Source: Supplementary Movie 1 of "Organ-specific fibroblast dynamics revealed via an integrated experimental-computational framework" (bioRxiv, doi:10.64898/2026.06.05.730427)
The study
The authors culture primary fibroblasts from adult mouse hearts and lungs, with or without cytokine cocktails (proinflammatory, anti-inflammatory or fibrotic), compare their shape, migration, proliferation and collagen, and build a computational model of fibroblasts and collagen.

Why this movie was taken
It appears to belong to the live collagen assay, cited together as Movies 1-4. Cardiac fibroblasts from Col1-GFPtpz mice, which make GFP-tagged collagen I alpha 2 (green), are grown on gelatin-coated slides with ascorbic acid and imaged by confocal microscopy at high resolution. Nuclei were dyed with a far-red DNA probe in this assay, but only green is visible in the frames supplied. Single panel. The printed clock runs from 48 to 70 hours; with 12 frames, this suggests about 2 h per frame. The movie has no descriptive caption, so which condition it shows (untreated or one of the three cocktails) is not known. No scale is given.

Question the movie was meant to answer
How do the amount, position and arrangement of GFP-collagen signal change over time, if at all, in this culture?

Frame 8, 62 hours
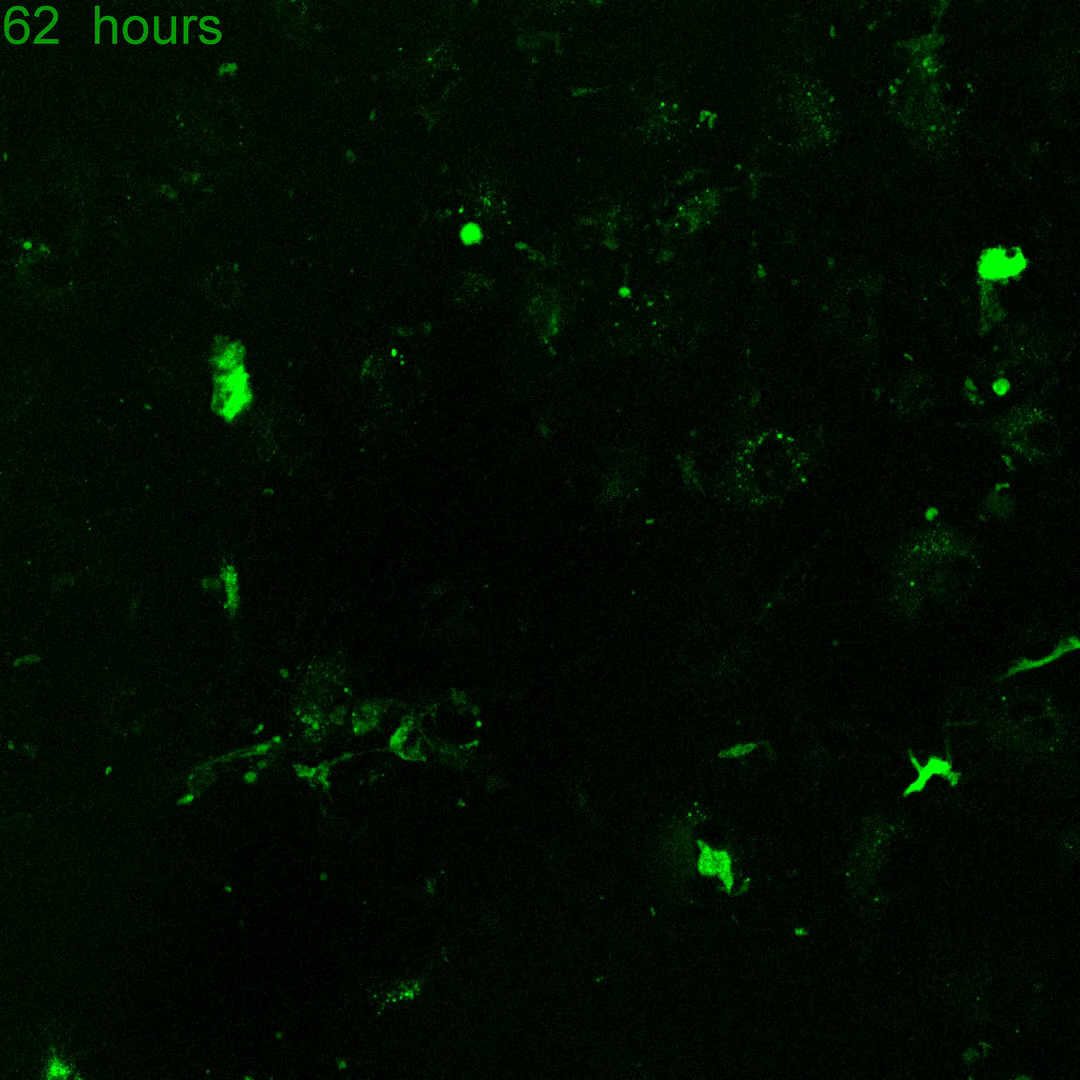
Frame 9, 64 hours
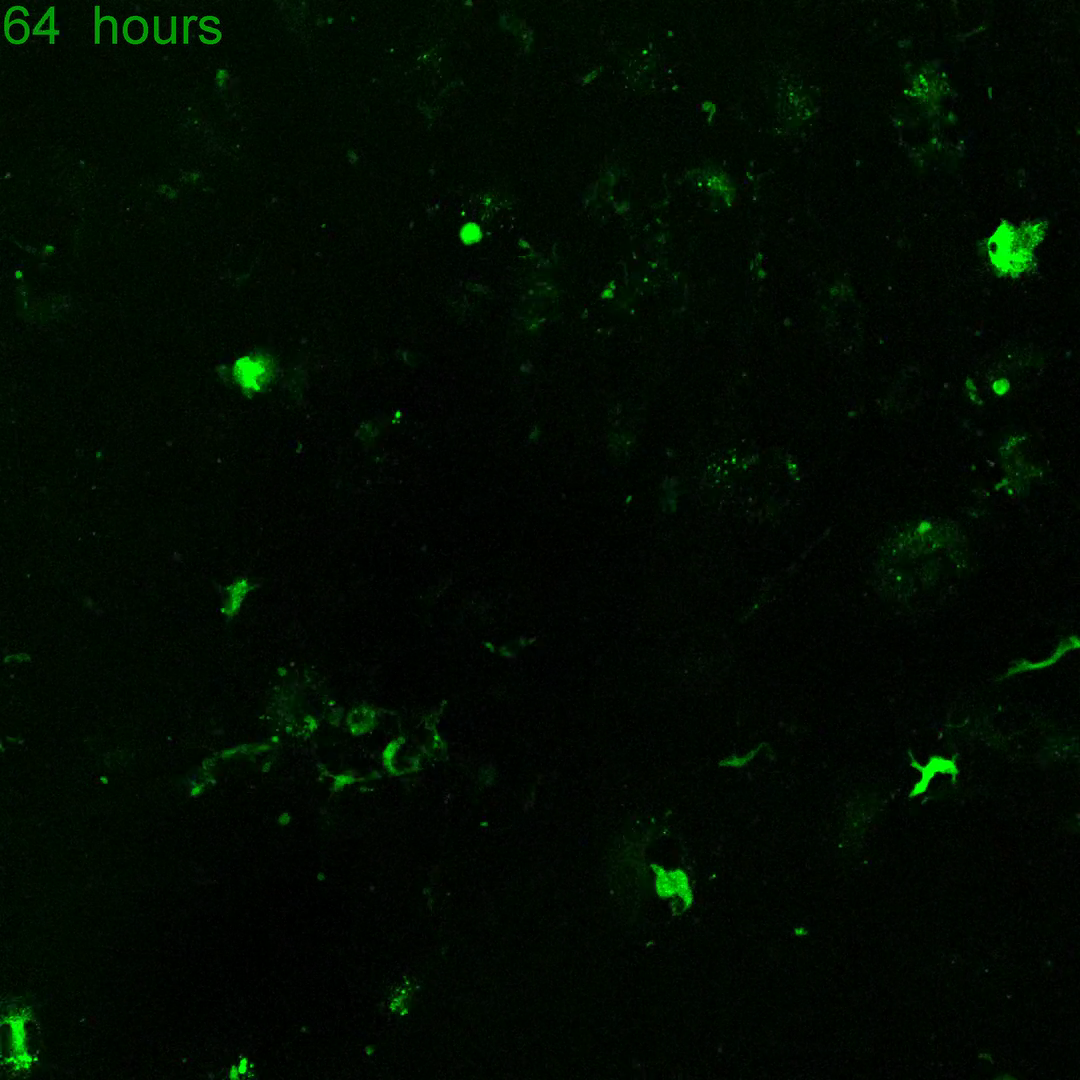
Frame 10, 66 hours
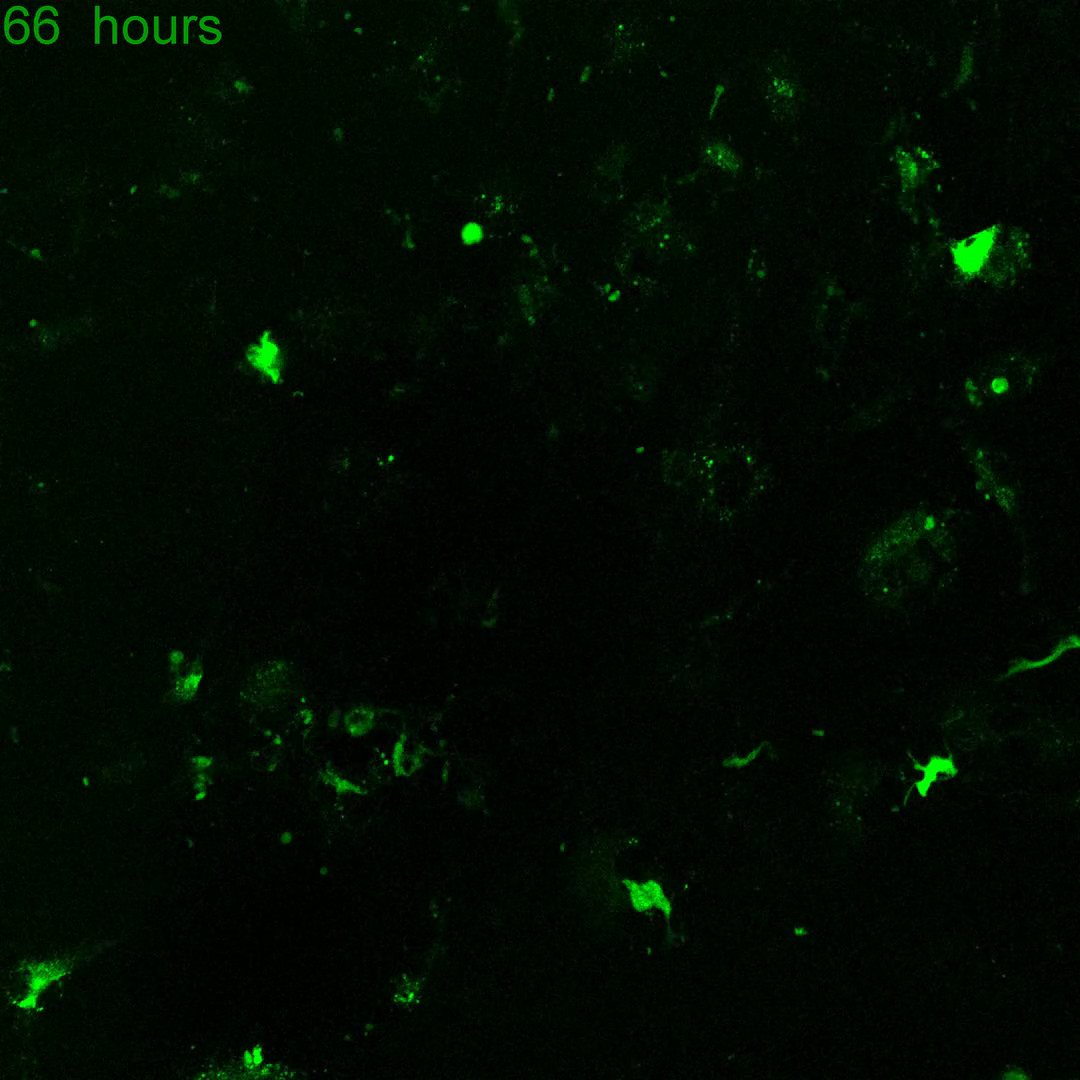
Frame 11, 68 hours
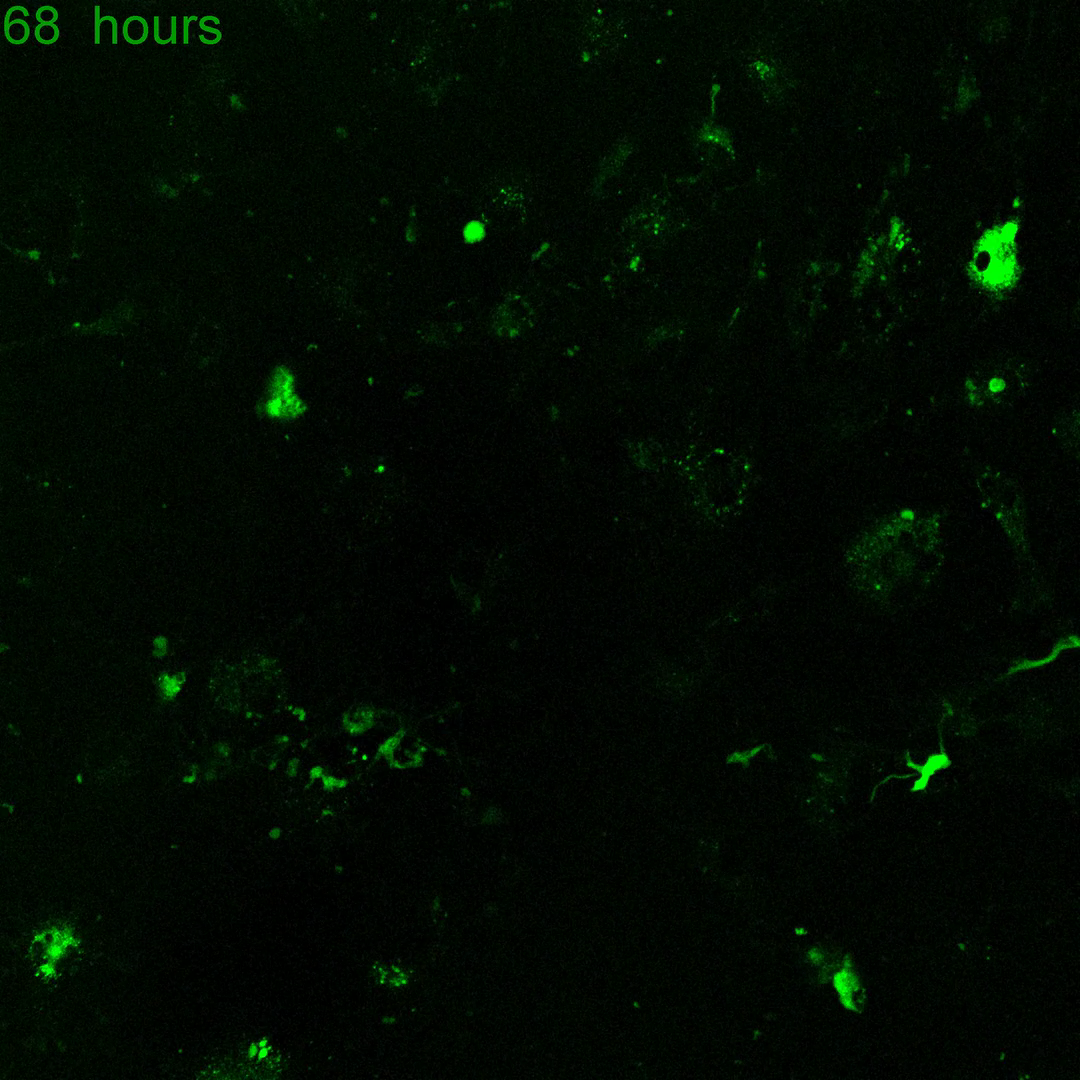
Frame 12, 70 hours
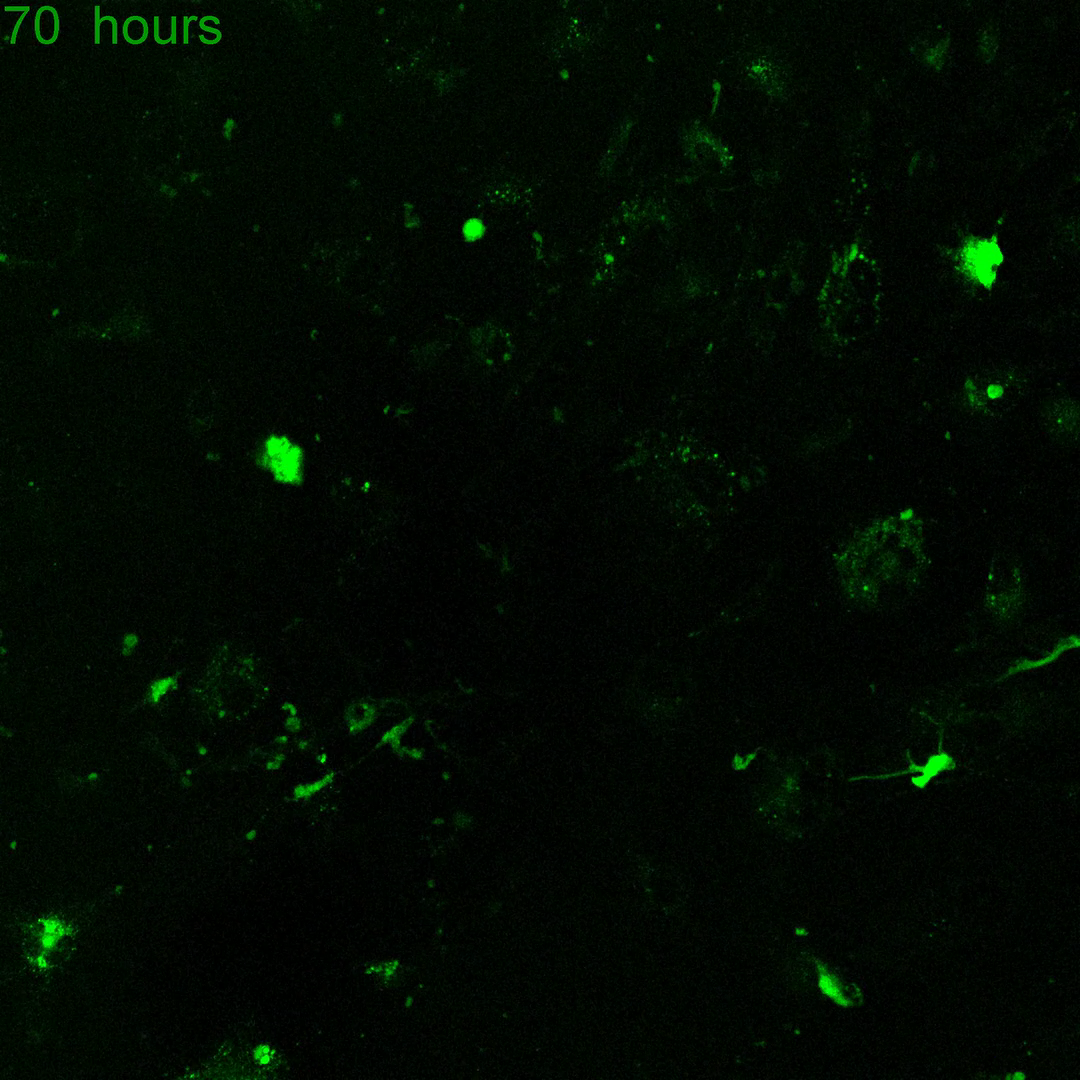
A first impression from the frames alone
A passing cell draws a long strand out of an anchored collagen clump whose core stays put. Seen: a short curved strand at 66 h is longer at 68 h and straight at 70 h, its tip keeping pace with a dim punctate cell while the clump's core holds. Inference: the cell is gripping and tensioning collagen. Because the core does not obviously shrink, the extra length could come from unfolding or thinning of slack material, or from new collagen added at the cell end as the cell withdraws. Those are different routes to a fibre: reshaping old matrix versus depositing under tension. Cell-driven stretching of tagged fibrils is already known from bone-cell cultures, so the unresolved part is where the length comes from.

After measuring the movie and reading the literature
Slack collagen strand swings out and straightens
In one event, a strand on a lump of fluorescent collagen gets longer and then straightens as a heart fibroblast moves off nearby; loops of similar length were on the lump hours earlier, so it may be old folded material opening out, but neither that nor pulling by the cell is proven.

Fibroblasts push and pull the collagen around them. Does this movie show a cell drawing a fibre out of a collagen lump, and where did the length come from? Two points limit the answer. The strand cannot be followed through 62-64 h, when it merges with the saturated core, and no focus, bleach-mark or force test can be run. This is also one event, on 1 of 6 bright objects inspected in this movie, with no clear repeat in three others, of which Movie 4 is too dense to judge.

The strand is real. Outside the core it is about 25 px long at 66 h, 63 at 68 h and 68 at 70 h, while a still strand in Movie 3 varies by about 3 px in 112. The core stays within about 4 px. The last step is mainly straightening: contour gains about 5 px, the ends move 12 px apart.

Earlier frames change the reading. The clump already carried a hairpin at 58 h and a hook, 62 px along its contour, at 60 h. Away from core glare and corrected by the ribbon, fluorescence per length is 3.1-3.8 in those loops and 3.46, 3.14 and 3.44 in the later strand. It did not thin as it lengthened. I infer that a slack strand unfolded, at about 60%.

The evidence against is substantial. An upper strand on the same clump brightened about four-fold between 60 and 70 h, so moving into focus, doubling or added collagen happens here and could contribute to the lower strand. The dim cell moves left as the tip does, but the steps differ, no contact is visible, and the strand end is 81 and 94 degrees off the cell at 66 and 68 h, pointing at it only at 70 h. Pulling by this cell is thus untested and about even odds. The saturated core also makes the first reader's 'core does not shrink' untestable; its area falls 7-14%.

The source paper tracks no strand; its only figure of this assay shows stills, alignment and nuclear travel. Straightening and looping of tagged collagen by cells is published (PMC12012225), as is repeated bending and straightening of GFPtpz-collagen fibrils in bone cultures (PMC6759523). What remains is one more example, in cardiac fibroblasts, with a length and brightness record that favours stored slack without proving it. Z-stacks every few minutes over 60-70 h, with bleach marks and a cell-edge marker, would decide.

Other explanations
1. Strand tilting or moving into the focal plane: about 20%, can act together with unfolding. For: single plane as supplied; the upper strand's 4-fold brightening; faint material under the core at 64-66 h. Against: the strand's own GFP per px is level, and it changes shape in plane at 68-70 h.
2. New collagen added at the tip or cell end: about 13%. For: no thinning; upper strand gains signal; the rate, about 38 px in 2 h, would be about 0.07 micrometres per min if a pixel is near 0.2 micrometres (guess, no scale given), close to the published 0.10 (PMC12012225). Against: loops as long and bright existed at 58-60 h; contour nearly stops growing at 68-70 h when the cell moves furthest.
3. Elastic stretching of a short strand: about 3%. Against: GFP per px does not fall (3.46, 3.14, 3.44).
4. Drift, splice or display artefact: under 2%. Ribbon fixed, no repeated frames seen.
Agent, judged separately: medium flow or an unseen cell about 30%, otherwise unresolved. For: misalignment in 2 of 3 frames, no visible contact. Against: alignment at 70 h, still ribbon, and the upper strand re-aims while a second dim cell is beside it.

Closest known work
PMC12012225 (opened at keyword passages), nearest: live mNG-collagen I alpha 2; lists 'Straightening' of curved fibrils likely driven by force from the cell above or by migration (Fig 9B), 'Looping', including pre-existing fibrils looped by cell forces, and growth at 0.10 micrometres per min. Same: tagged collagen, loops, straightening. Left as new: one cardiac fibroblast example with a length and GFP-per-length record, consistent with, not proving, unfolding from a clump.
PMC6759523 (opened at keyword passages): GFPtpz-collagen in bone cultures; fibrils stretched and distorted by local cell motion, one straight, deformed, then straight again. Same reporter; different cells and dense network.
Lu 2018 (JBMR): not found in search, not opened; known through a check.
PMC12595305, PMC7407560, PMC4539566: search openings only; membrane fibril assembly, myosin-dependent tractional remodelling, fibronectin strain.

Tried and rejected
Automatic dim-cell segmentation failed, replaced by windowed centroids. First minimal-path trace of the 60 h hook took a shortcut; ridge-snapped polylines used. First GFP-per-px values included core glare and had errors up to 84; repeated on free segments (errors 11-24). Core GFP loss as a budget for strand gain rejected: saturated core, and core and ribbon both dim. The upper strand, first set aside, was measured as a control in a check and went against the reading. The earlier statement that steady alignment supported pulling was narrowed to one frame.

